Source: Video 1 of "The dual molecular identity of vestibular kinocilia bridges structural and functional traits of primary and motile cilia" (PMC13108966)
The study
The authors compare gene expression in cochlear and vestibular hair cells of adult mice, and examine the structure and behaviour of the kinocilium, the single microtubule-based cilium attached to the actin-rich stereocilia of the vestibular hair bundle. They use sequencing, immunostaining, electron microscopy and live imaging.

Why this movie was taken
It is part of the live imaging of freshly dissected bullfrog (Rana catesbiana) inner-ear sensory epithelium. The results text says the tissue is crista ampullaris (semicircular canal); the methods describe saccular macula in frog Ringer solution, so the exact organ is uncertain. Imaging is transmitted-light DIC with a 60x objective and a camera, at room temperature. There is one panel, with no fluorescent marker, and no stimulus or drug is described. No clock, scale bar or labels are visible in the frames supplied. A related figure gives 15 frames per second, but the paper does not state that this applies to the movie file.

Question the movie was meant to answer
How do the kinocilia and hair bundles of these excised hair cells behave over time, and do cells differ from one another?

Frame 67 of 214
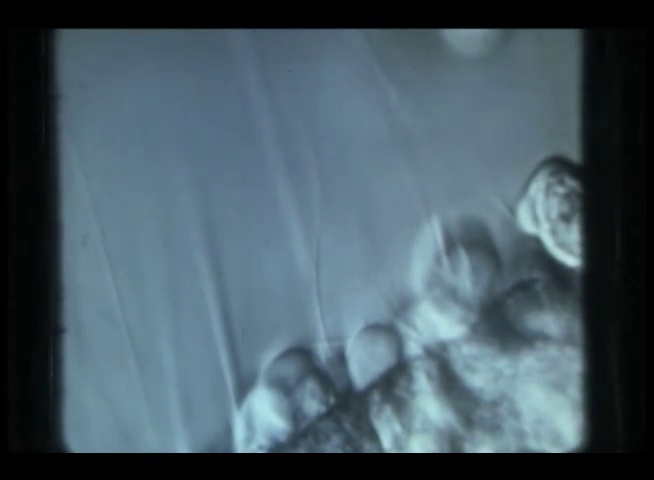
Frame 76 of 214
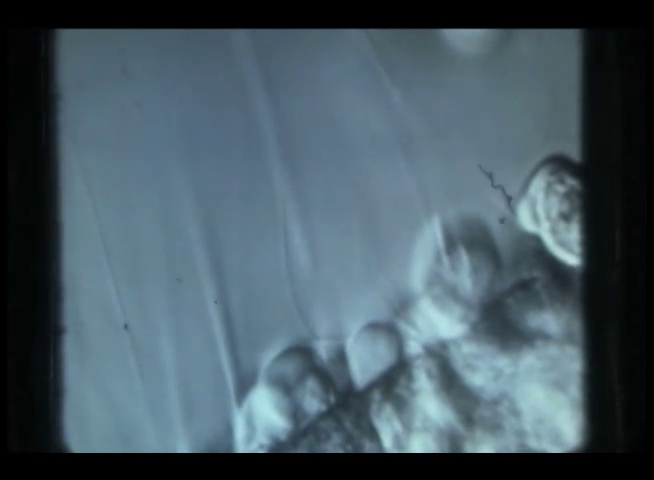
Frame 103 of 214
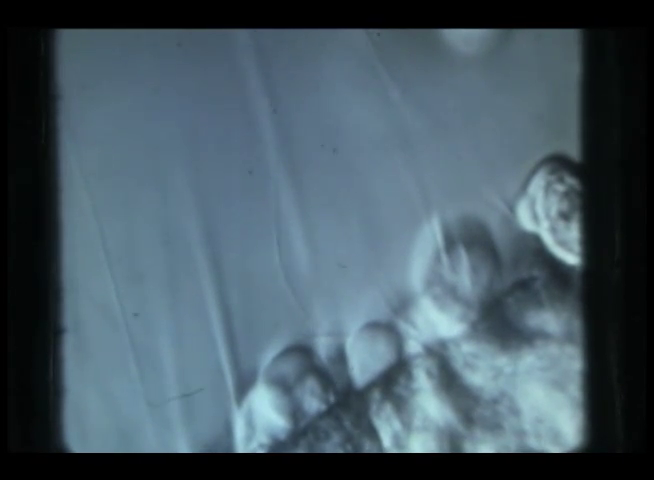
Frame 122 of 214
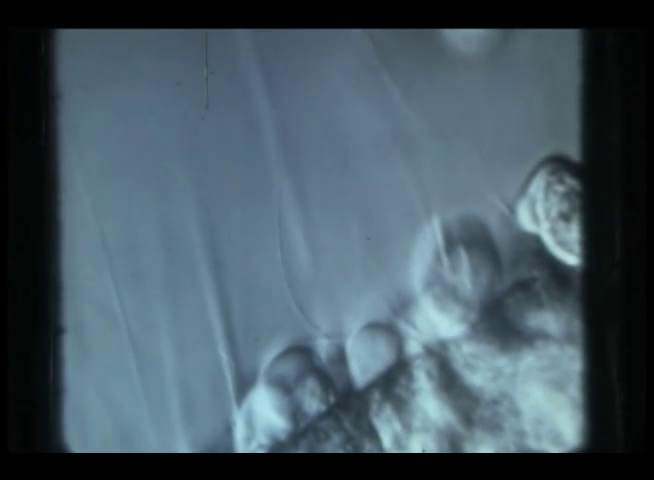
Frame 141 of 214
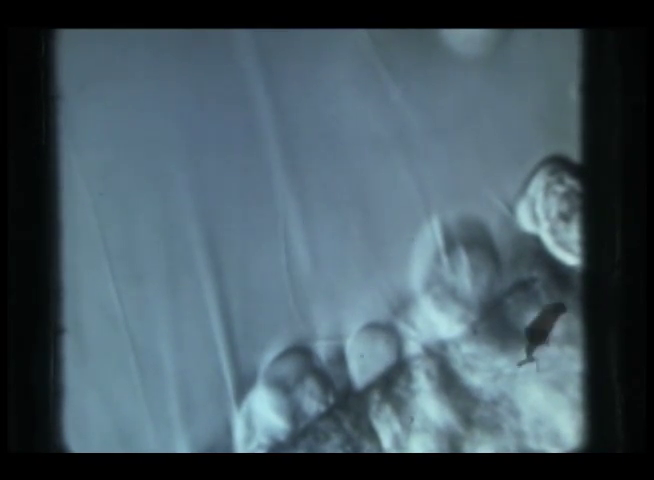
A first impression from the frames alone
Stroke is asymmetric and one-sided: slow outward bow, fast return that starts at the base. Seen: the shaft takes most of each cycle to bow away from the large dome. It then returns in about six or seven stored frames, with the lowest part fading first and a faint lower piece appearing past upright (near 62, 84, 127-128, 190). The large bow is always on the same side. Known: motile cilia often have unequal strokes with bend switching that spreads from the base. Inference: dynein activity is probably biased to one side of the axoneme. The bias might align with bundle polarity, so that beating pushes or pulls the bundle along its sensitive axis.

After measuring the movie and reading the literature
Beating kinocilium: uneven timing, but bends both ways
One beating sensory-cell cilium from a bullfrog ear crosses back in one direction faster than it moves in the other, usually letting go near its base first, but on average it bends about equally far to both sides; it looks one-sided because the fast phase is hard to see.

The question is whether this kinocilium beats lopsidedly, with a slow bow to one side and a fast return that begins at its base. What cannot be settled here: the three-dimensional path, the motor cause, bundle polarity, and whether another cell does the same. Both movies probably show one cell.

The movie behaves like cine film converted to video, with every fifth frame duplicated, so I count unique frames. Eleven beats recur every 14-18 frames. Low on the shaft, the crossing away from the left bow takes a median of 2 frames and the way back 8.5; the order held in 8 of 8 measurable beats. In Video 2 it is 2 against 4 frames, in 21 of 22 beats with one tie. The timing difference is real in projection but its size varies, and in Video 2 the leftward movement is quick then held.

The reversal usually starts low. The left-bowed shaft fades low first in 8 of 11 beats, with two ties and one opposite, and in 30 of 30 in Video 2. An earlier version of this test gave 11 of 30 opposite in Video 2 because its window caught the next beat; I report it because I corrected it afterwards. S-shaped shafts in single frames and the base-to-tip sequence in averages agree. This is what an active travelling bend does; passive drift is unlikely, while a bundle pushing its cilium remains a minor rival.

The bow is not confined to one side. After reversal the shaft is found on the right-hand path in 10 of 10 and 29 of 29 testable beats, above both controls. Averages give a rightward bow of 26-29 pixels against 23-31 leftward in Video 2, and 19-29 against 18 in the main movie. Bow size was not measured beat by beat. The bow is missed by eye because contrast falls close to background then; blur and defocus both explain that, and my data do not separate them.

The proposed dynein bias is therefore only partly supported. Both bends form, as switching models expect. Fast and slow strokes are standard for motile cilia; tracheal cilia also show a height difference that a single focal plane would miss.

The paper reports flagella-like beating and shows displacement to both sides in Figure 7B, without stroke timing or wave direction in the passages I found. The stated 5-10 Hz does not match about 1-1.5 Hz at 15-24 frames per second unless the film is slowed. Older frog and eel reports could not be read. An ordinary ciliary beat in an unusual cilium: modest interest.

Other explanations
1. Geometry: 3D path, return leaves focus, equal strokes project unequally. For: contrast falls near control in the return and the main shaft also dims in mid leftward sweep; one plane only. Against: the shaft is still detected in projection during the return in 39 of 39 beats. Sole cause about 12%; partial out-of-plane part about 50%. Motion blur explains the dimming equally well; my contrast data do not separate them.
2. Splice or film damage: under 2%; regular duplicates, same sequence every beat.
3. Passive drag by flow or tissue: about 3%; drift at most 0.3 px and neighbouring shafts look still, but flow was not measured.
4. Transduction-driven bundle oscillation moving the cilium: about 5%. A low-first start fits this too; the S-shaped bend along the shaft favours an active shaft. The EGTA test in the paper was in mouse.
5. Base-first appearance from uneven visibility (the low shaft fades sooner): possible in the main movie, where 3 of 11 beats do not show low-first; less likely given S-shapes and the averaged arrival sequence.
6. Stroke aligned with bundle polarity: not testable.

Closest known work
Nearest: PMC13108966 (source, opened): same beating, called flagella-like. Left as new: per-beat counts of stroke timing and reversal order in probably one cell.
PMC6197291 (opened by passages): single isolated mouse tracheal cilia beat with a fast effective and a slow recovery stroke at different heights; the same timing asymmetry in a classic motile cilium, and a warning that it has a height component that one plane misses.
PMC6249098 (opened by passages): side-switching of dynein, base-to-tip propagation, principal and reverse bends; not kinocilia.
PMC13143272 (opened): Insight, 'whip-like' motion, no waveform analysis.
PMC12190475 (opened by passages): preprint, same claims.
PMC3555896 (opened): most zebrafish otic vesicle cilia, kinocilia included, immotile; a contrast.
Flock 1977 and Rusch & Thurm 1990: not opened; the source says they saw rhythmic flagella-like kinocilium beating in frogs and eels. They may already describe this.

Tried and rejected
Simple median background (left a ghost of the shaft; replaced by shaft-masked background). Automatic single-frame tracing in the return (jumps to dust). Row-wise maxima in averages (false edge points). First per-beat lag test (19 of 30, 11 opposite in Video 2; window caught the next beat), replaced by first fading after the peak, three thresholds; this change was made after seeing the result. Contrast versus speed could not separate blur from defocus. First matching of the two movies was ambiguous. Averages at t=+4 to +5 in Video 2 are unreliable (sd up to 17 px). Earlier '5-6 fold' speed ratio came from averages; per-beat durations give about 4-fold (main) and 2-fold (Video 2).

